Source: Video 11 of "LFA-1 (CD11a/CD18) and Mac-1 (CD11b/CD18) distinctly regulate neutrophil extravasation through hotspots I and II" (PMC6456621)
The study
The authors use two-photon microscopy in living, anaesthetised mice to film neutrophils leaving blood vessels of the cremaster muscle, and to follow two integrins, LFA-1 (CD11a/CD18) and Mac-1 (CD11b/CD18), in them.

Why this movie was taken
It follows Mac-1 in neutrophils at a late stage of leaving the vessel; a matching movie was made for LFA-1. The mouse is a Mac-1 FRET knock-in (CD11b-mYFP/CD18-mCFP), and the tissue was stimulated with the bacterial peptide fMLP. Red is Alexa 594 anti-CD31, marking endothelial cell borders. Top left: CD18-mCFP (cyan) with red. Top right: CD11b-mYFP (yellow) with red. Bottom left: red alone. Bottom right: CFP/YFP ratio on a rainbow scale with red; the ratio is used as a readout of integrin conformation. No colour key is visible, so which colours mean a high ratio is unsure. 25 frames, 30 s apart, printed clock 00:00:00 to 00:12:00 (12 min). Scale bar 20 µm.

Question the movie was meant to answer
What do the shape and position of the neutrophils do over time, and how are CD18, CD11b and their ratio distributed within the cells?

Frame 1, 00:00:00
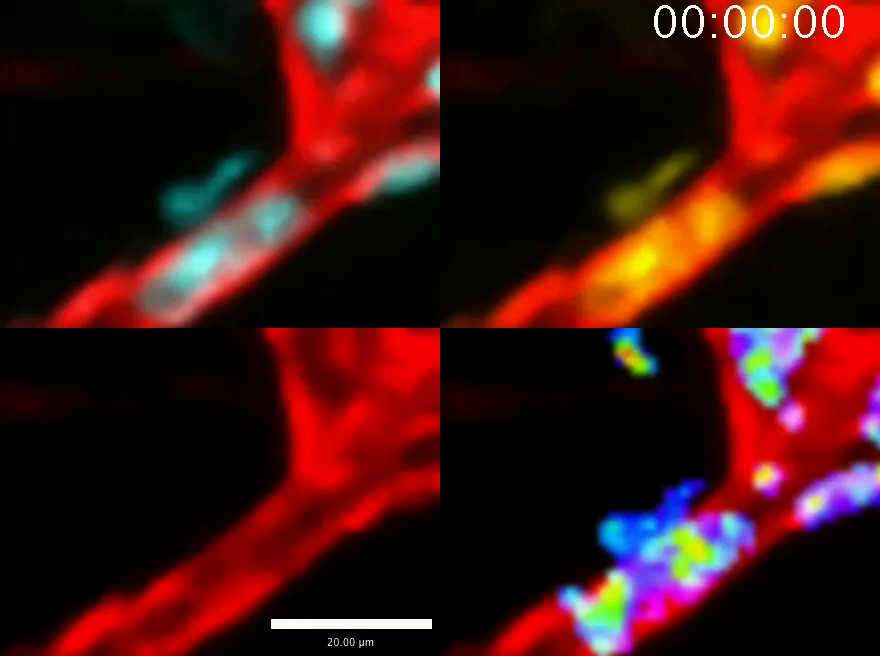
Neutrophils fill a narrow branch of an inflamed cremaster microvessel near its junction with a wider vessel, and one already lies largely outside the CD31-marked endothelium. Its rounded body sits beside the wall, and a thin process about 6–7 µm long runs from it toward the junction. This fits a cell late in exit with its rear still drawn out or attached, but a single frame cannot show which end leads.

fMLP normally activates neutrophils through formyl-peptide receptors, bringing stored Mac-1 to the surface and switching it toward its ligand-binding form. Mac-1 then grips endothelial ligands such as ICAM-1 during crawling, and a departing cell must eventually release its rear. In this knock-in, the fluorophores sit on the two Mac-1 subunits. If activation separates their cytoplasmic tails, FRET falls and CFP/YFP should rise.

CD18 and CD11b largely coincide, as expected of a heterodimer, and both extend through the outside cell's body and process. A patch within the process is about as bright as the body's centre, although the process is only about 2.5 µm thick, so Mac-1 or folded membrane is probably gathered there. The whole cell is dimmer than the luminal ones, perhaps from less Mac-1 or from imaging depth. Its ratio is fairly uniform, whereas luminal cells are patchy, though the CD31 overlay alters their apparent ratio. The movie can now test whether the process retracts, and whether Mac-1 amount or conformation changes there.

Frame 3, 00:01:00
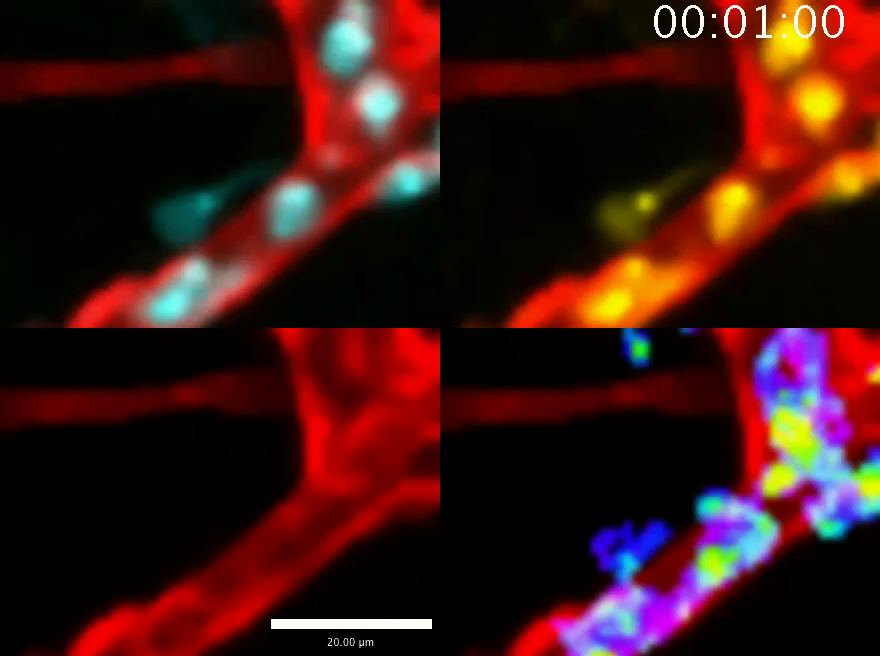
The outside neutrophil is probably crawling along the outer vessel wall while its rear stays attached. Relative to the vessel, which drifts in the field, its body has moved about 3 µm away from the junction, whereas the far end of the process has hardly moved. The process has therefore been stretched and thinned, from about 7 to 10 µm, making it more likely a trailing uropod than a leading protrusion. Actomyosin contraction would normally pull such a tail in once its adhesions release; the delay suggests they still hold.

A compact spot enriched in both CD18 and CD11b now sits where the tail meets the body. This could be clustered Mac-1 or simply gathered membrane. The body's ratio becomes more uniform and shifts slightly along the scale, but a neighbouring capillary has come into focus, so depth may contribute; the tail is mostly too dim to score.

Inside the branch, one neutrophil stays near the junction while its neighbour moves away, opening a gap.

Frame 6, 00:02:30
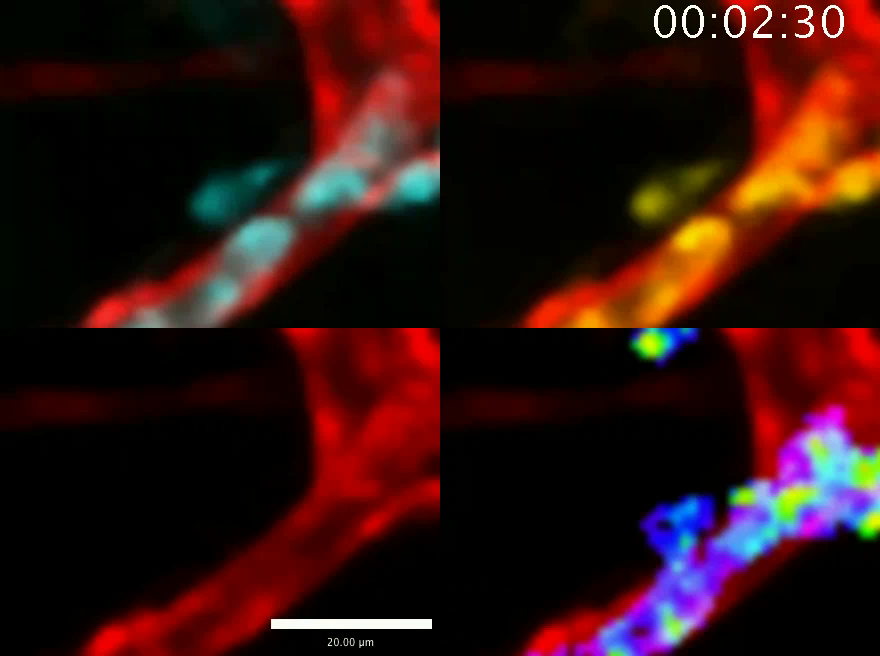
The outside neutrophil is closing the gap between its body and the junction, instead of pulling its tail free. Its process brightens by 00:01:30 and thickens by 00:02:00, from about 2.5 to 3 µm; then, mostly in the last 30 s, its body moves about 3 µm back toward the junction relative to the vessel, while the process tip stays near the wall. Cortical contraction against a held tether could do this. But the process could also be a leading protrusion that the body is flowing into, so my preference for a trailing uropod was too strong.

The CD18/CD11b-rich spot is still at the tail's root at 00:01:30; an elongated patch then lies within the process, closer to its tip by 00:02:30. Both subunits are in it, suggesting that membrane or intact Mac-1 is redistributing, if spot and patch are the same material. The ratio shifts in one frame and then returns, as luminal cells also fluctuate, so I see no sustained conformational change.

Inside, neutrophils move from the wider vessel into the branch, one covering about 12 µm in 90 s and elongating at its entrance. That pace fits crawling better than free flow.

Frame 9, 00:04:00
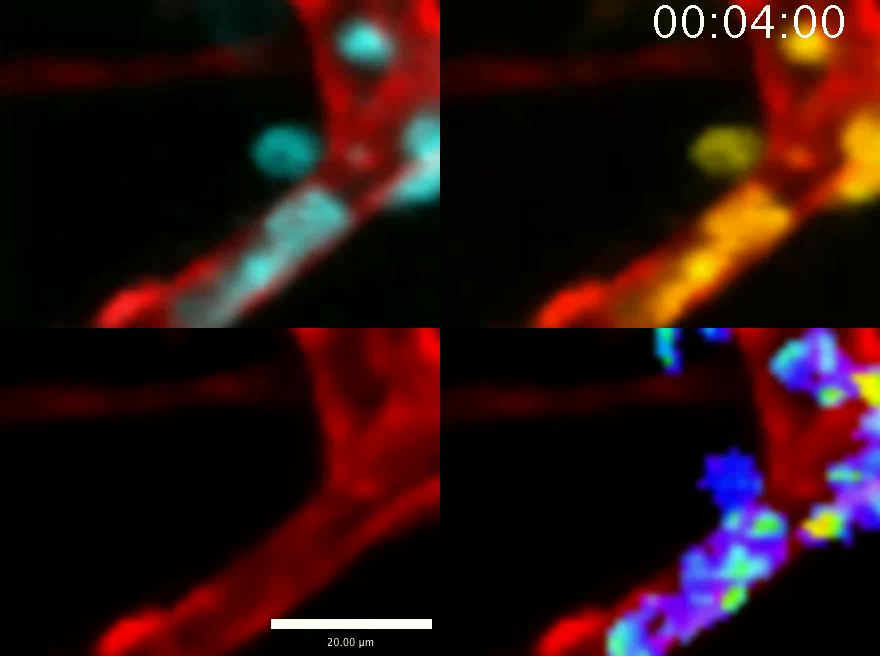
The outside neutrophil finishes drawing itself together, and it does so by bringing its body to the wall rather than pulling its process away. By 00:03:00 the body has swung around the process, whose tip stays beside the junction. By 00:03:30 the body has absorbed the process, leaving a rounded cell, about 9 × 7 µm by 00:04:00. Allowing for vessel drift, the body travels roughly 8–9 µm while the wall end moves only about 1 µm. The wall end was therefore probably the firmer anchor, with actomyosin contraction gathering the cell toward it. A leading protrusion filled by the advancing body remains possible; simple uropod release, which should pull the wall end away, now looks unlikely.

The CD18/CD11b-rich patch disappears as the process merges, and both subunits spread through the rounded cell, as expected if membrane carrying intact Mac-1 is reabsorbed. A small ratio spot on the branch-facing side is gone by 00:04:00, leaving the cell nearly uniform, while luminal neutrophils remain patchy.

Inside, neutrophils pack further into the branch, and another appears in the wider vessel.

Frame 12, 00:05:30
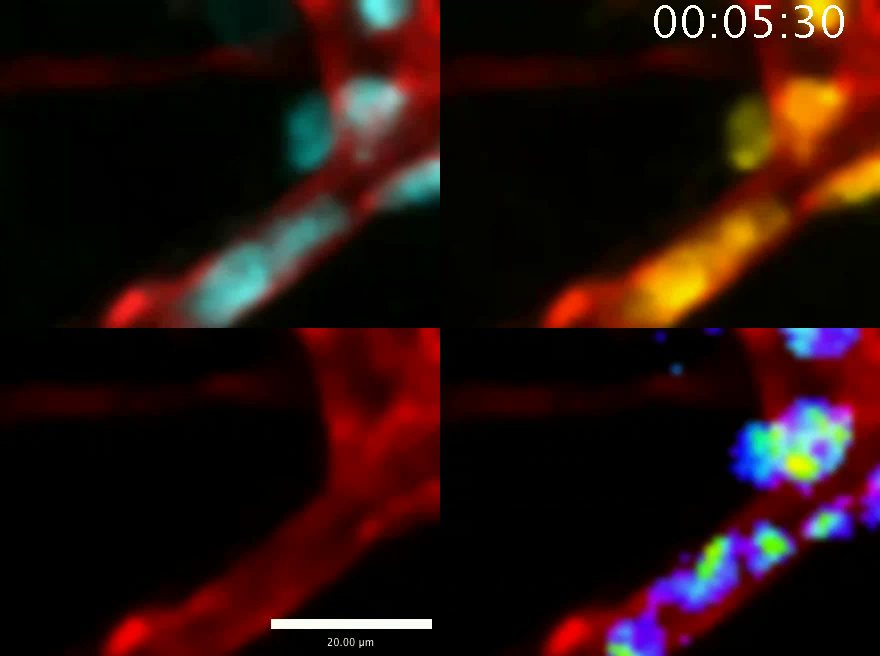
The outside neutrophil now spreads against the wider vessel and probably crawls along its outer surface. It stays compact, shifting about 4 µm toward and along the wall, away from the branch. By 00:05:00 it has turned its long axis parallel to the endothelium, and by 00:05:30 it is about 9 × 5.5 µm. The vessel hardly drifts, so adhesion to the outer wall, perhaps to pericytes or basement membrane, is a likely cause. This strengthens the idea that the wall end was adhesive. I see no passage back through the CD31 border.

CD18 and CD11b remain spread through the cell. A ratio spot at 00:04:30 is gone 30 s later; the shift at its vessel-facing edge at 00:05:30 lies where a luminal neutrophil adjoins it, so mixed signal could explain it.

Inside, after 00:04:30, a neutrophil in the wider vessel advances toward the junction, narrowing toward it, while others move deeper into the branch.

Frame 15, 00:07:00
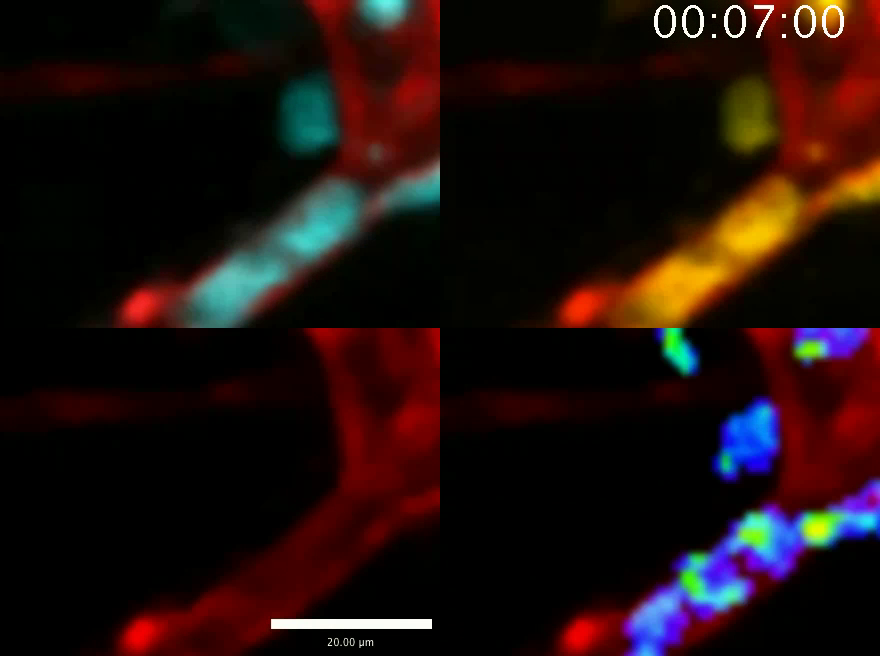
The outside neutrophil pivots on the vessel wall and then spreads along it again, as expected of a cell probing for footholds. At 00:06:00 its long axis swings roughly perpendicular to the endothelium, leaving only one end near the wall; by 00:06:30 it tapers toward the wall, and by 00:07:00 it lies alongside it, about 10 × 7 µm. The tapered end at 00:06:30 points to the same part of the wall, within about 1 µm allowing for drift, where the process ended at 00:03:00. Although the body shifts about 3 µm along the wall away from the branch, its contact still includes that point. One lasting anchor with the rest of the cell lifting off and resettling would explain this, though no adhesion is labelled.

CD18 and CD11b stay spread through it. The vessel-facing ratio shift vanishes once the luminal neighbour moves on, supporting mixed signal; small ratio spots still change place without a lasting polarity.

That luminal neutrophil narrows and crosses the junction into the branch, travelling about 14 µm in 90 s, which fits guided crawling. A faint CD18/CD11b-positive spot is uncovered at the junction. It is not a tail shed in this crossing, because it lay at the same vessel position at 00:00:00 and at 00:04:00–00:05:00; a stuck fragment or an out-of-focus part of another cell could explain it.

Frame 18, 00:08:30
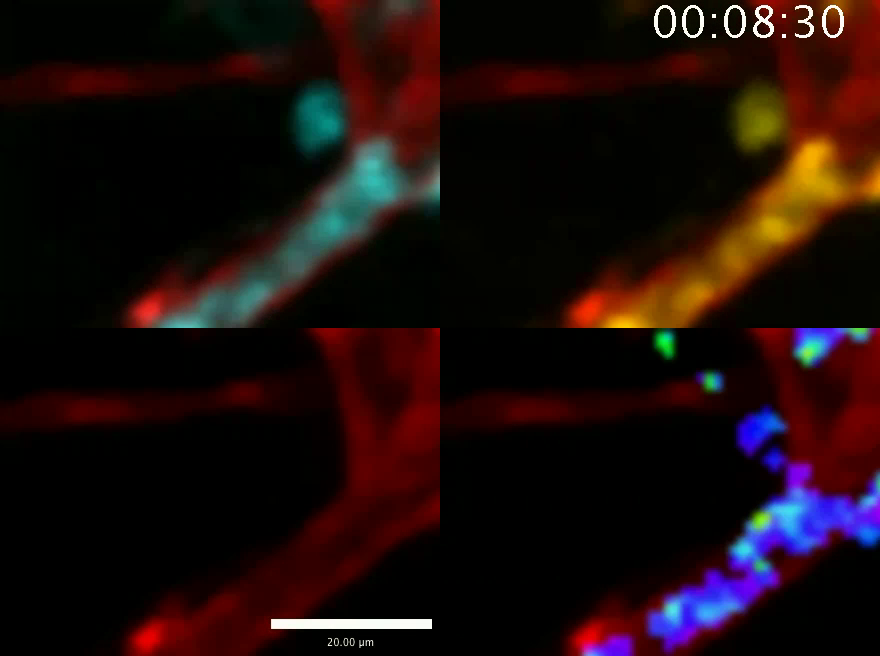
The outside neutrophil holds its place on the vessel wall, so adhesion probably still outweighs any directed drive into the tissue. It rocks rather than travels: by 00:07:30 it shortens and shifts about 2 µm along the wall away from the branch, at 00:08:00 its far side tapers outward, and by 00:08:30 it is rounded beside the wall, back near its starting point.

CD18 and CD11b stay together but are not even: at 00:07:30 and 00:08:00 both are brighter toward the wall and junction than at the opposite end, and a bright patch remains on the wall side at 00:08:30. More Mac-1 near the contact is possible, as is a thicker cell body there. Its scored ratio area shrinks and shifts along the scale, but the signal is dim and focus has changed; another faint outside cell flips ratio between frames, so I would not infer a conformational switch.

Inside, neutrophils at the branch mouth extend about 5–6 µm toward the wider vessel from 00:08:00, while the column behind becomes narrower and dimmer. This could be a cell reversing or spreading across the junction. They cover the faint junction spot, leaving its origin unresolved. Strong luminal ratio patches shift position and mostly fade by 00:08:30, suggesting fluctuation rather than stable polarity.

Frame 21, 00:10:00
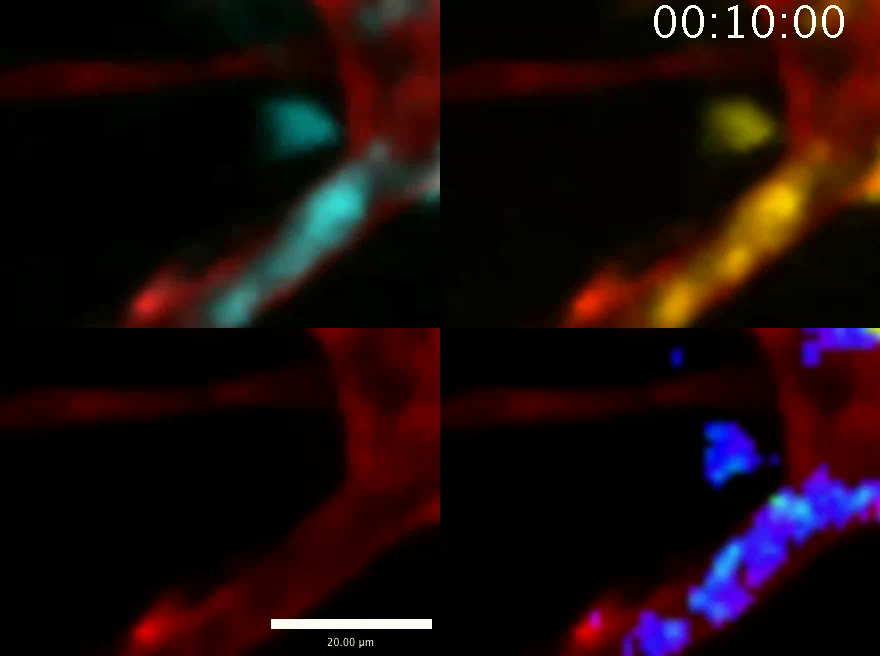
The outside neutrophil now polarises away from the vessel, reaching into the tissue while keeping a narrow end at the wall. At 00:09:00 it extends along the endothelium away from the branch, by 00:09:30 it has rounded up, and by 00:10:00 it is a wedge about 10 µm long. Its broad side has advanced roughly 4 µm outward while its tip stays about 1 µm from the wall. This suggests actin-driven spreading at a front, with the rear still held. It tapered similarly at 00:06:30, to almost the same part of the wall, and settled back, so one anchor may persist and departure is not assured.

CD18 and CD11b reach both ends, but both are denser in the middle and wall-facing part of the wedge than in its spreading outer side, by about 35–40%; the very tip does not stand out. Mac-1 held near the rear would look like this, but so would a thin, flat front. A ratio spot in the extension at 00:09:00 is gone 30 s later, and the wedge is nearly uniform.

Inside, the neutrophil at the branch mouth has withdrawn about 4 µm by 00:09:00, so its reach toward the wider vessel was not a sustained reversal; it then elongates. The uncovered junction spot remains in place, consistent with a fragment or an out-of-focus cell part.

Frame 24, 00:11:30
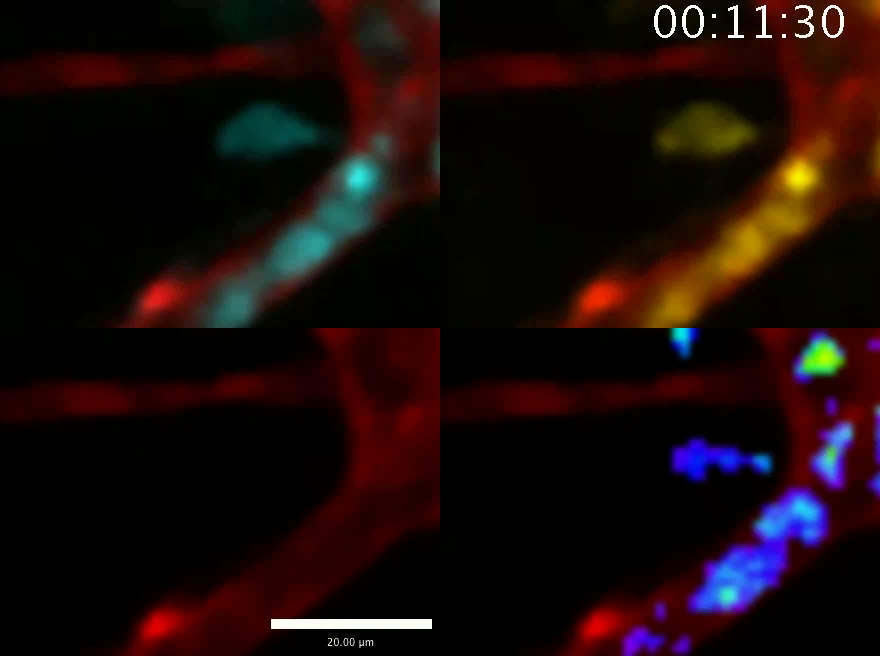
The outside neutrophil now moves farther into the tissue with its rear drawn into a fine tail, which favours real progress outward over another rocking cycle. Its outer edge advances about 6 µm in 90 s while the vessel hardly drifts. At 00:11:00 the body has rounded up about 5 µm from the wall, yet a faint strand positive for both subunits still bridges most of that gap; by 00:11:30 the cell is stretched to about 13 µm, with a dim tip reaching close to the endothelium at nearly the same part of the wall. A thin tether that stayed attached while the front pulled against it explains this better than a newly extended process.

CD18 and CD11b dim together. At 00:10:30 and 00:11:00 both form a compact bright patch in the wall-facing half of the body, and at 00:11:30 they are brightest near the root of the taper, while the tail itself is faint. Mac-1, or folded membrane carrying it, therefore gathers at the rear of the body rather than at the attached tip. A ratio spot at the outer end at 00:10:30 vanishes within 30 s, and the slight shift at the tail tip at 00:11:30 is too dim to call a conformational change.

Inside, the neutrophil at the branch mouth separates from its neighbour and draws in; by 00:11:00–00:11:30 both subunits form a compact spot about 4 µm wide, brighter by about a quarter than at 00:10:30. Rounding or membrane folding could do this as well as clustered Mac-1, and no stable ratio change accompanies it.

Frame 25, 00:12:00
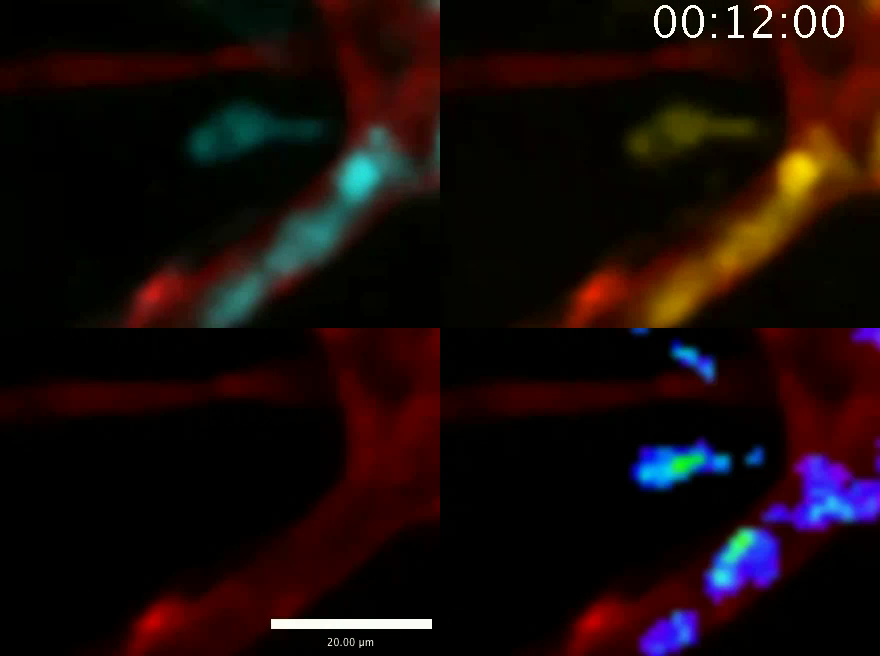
The outside neutrophil continues into the tissue, its rear now drawn into a distinct tail, as expected of front protrusion pulling against a lingering rear attachment. Its outer edge advances another 3–4 µm and the cell reaches about 17 µm, including a tail about 7 µm long. The visible tip now sits about 3 µm from the endothelium, still pointing to within about 2 µm of where the early process met the wall, so that attachment may be yielding, though a thinner tether could be invisible. This strengthens the trailing-tail reading, but the movie ends before retraction.

CD18 and CD11b both extend through body and tail and are brightest at two places, the leading end and the root of the tail; the tail tip has no bright accumulation. The body's ratio shifts along the scale, most strongly near the tail's root, while junction neutrophils do not share this change. Comparing the two fluorophore panels suggests that the shift is toward higher CFP/YFP, the direction expected if the subunits' tails separate. But this is one dim, final frame, and earlier shifts reversed within 30 s, so conformational change during elongation is only possible.

Inside, the compact bright region at the branch mouth enlarges from about 4 to 5 µm without brightening further or showing a matching ratio peak. That favours a rounded neutrophil changing shape over growing Mac-1 accumulation.

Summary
Neutrophils use adhesion to grip the vessel wall and cytoskeletal force to leave it, so exit ends only when the last hold gives way. Here one neutrophil is already largely outside the CD31-marked endothelium at 00:00:00; the crossing itself is not seen. Its process toward the junction stretches to about 10 µm by 00:01:00, then the body gathers toward that wall end and absorbs it by 00:03:30, suggesting that the wall end was the firmer anchor. From 00:04:30 the cell spreads, pivots and rocks along the wider vessel and makes little outward progress. From 00:03:00 until the tail's visible tip pulls back, its contact keeps including the same part of the wall, within about 2 µm, as if one anchor persisted. At 00:10:00 it becomes a wedge reaching into the tissue; at 00:11:00 a faint strand still bridges the gap to the wall, and by 00:12:00 the cell is about 17 µm long with a 7 µm tail. Front protrusion against a lingering rear attachment fits best. Other neutrophils keep moving inside the branch, at paces that fit crawling. Actomyosin force and the adhesion molecules involved are inferred.

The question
The movie answers partly. Shape and position are clear: an elongated cell (00:00:00–00:02:30) becomes compact beside the wall (00:03:30–00:09:30), then moves outward with a tail (00:10:00–00:12:00). CD18 and CD11b largely coincide and reach both body and tail, but not evenly: a bright patch lies in the process or at its root at 00:00:00–00:02:30, and from 00:10:00 both are denser in the wall-facing part of the body, ending at the tail's root and the leading end at 00:12:00. The tail tip is not enriched. Cell thickness could contribute. The ratio is mostly uniform, with spots lasting about 30 s and no stable front–rear pattern. At 00:12:00 it shifts near the tail's root, probably toward higher CFP/YFP, but a luminal neutrophil deeper in the branch shows a similar patch. Dim signal, the hidden colour key and one scored cell leave conformation unresolved.

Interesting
1. The outside neutrophil lingers on the wall for about 5 minutes (00:04:30–00:09:30) before polarising outward. It may be searching for an exit: neutrophils elsewhere use gaps between pericytes and thin regions of the basement membrane (PMC3448630). The delay is clear; its cause is a guess. Pericyte and laminin labels, with many tracked cells, would test this.

2. The cell first gathers toward its wall end, then later draws out a tail from almost the same place. In the matching LFA-1 movie a neutrophil also stretches from one wall spot, swings back, leaves again, and CD18/CD11a-positive material stays on the wall after it has gone. A slow-releasing anchor may therefore be shared behaviour. In other work, elongated uropods reflect integrin-mediated attachment to the vessel, and LFA-1 release is one step in detachment (PMC13694715). I am moderately sure of the attachment, but not that Mac-1 provides it. Acute Mac-1 or LFA-1 blockade, ROCK inhibition, or laser cutting of the tail to measure recoil could separate adhesion from contraction.

3. Both subunits gather at the rear of the departing cell's body from 00:10:30 rather than in the attached tail. This could be Mac-1 drawn toward the trailing end, or simply where the cell is thickest; a luminal neutrophil at the branch mouth also brightens as it compacts (00:11:00–00:11:30), without a stable ratio change. Confidence is low. A membrane marker, an active-Mac-1 antibody and z-stacks would distinguish them.

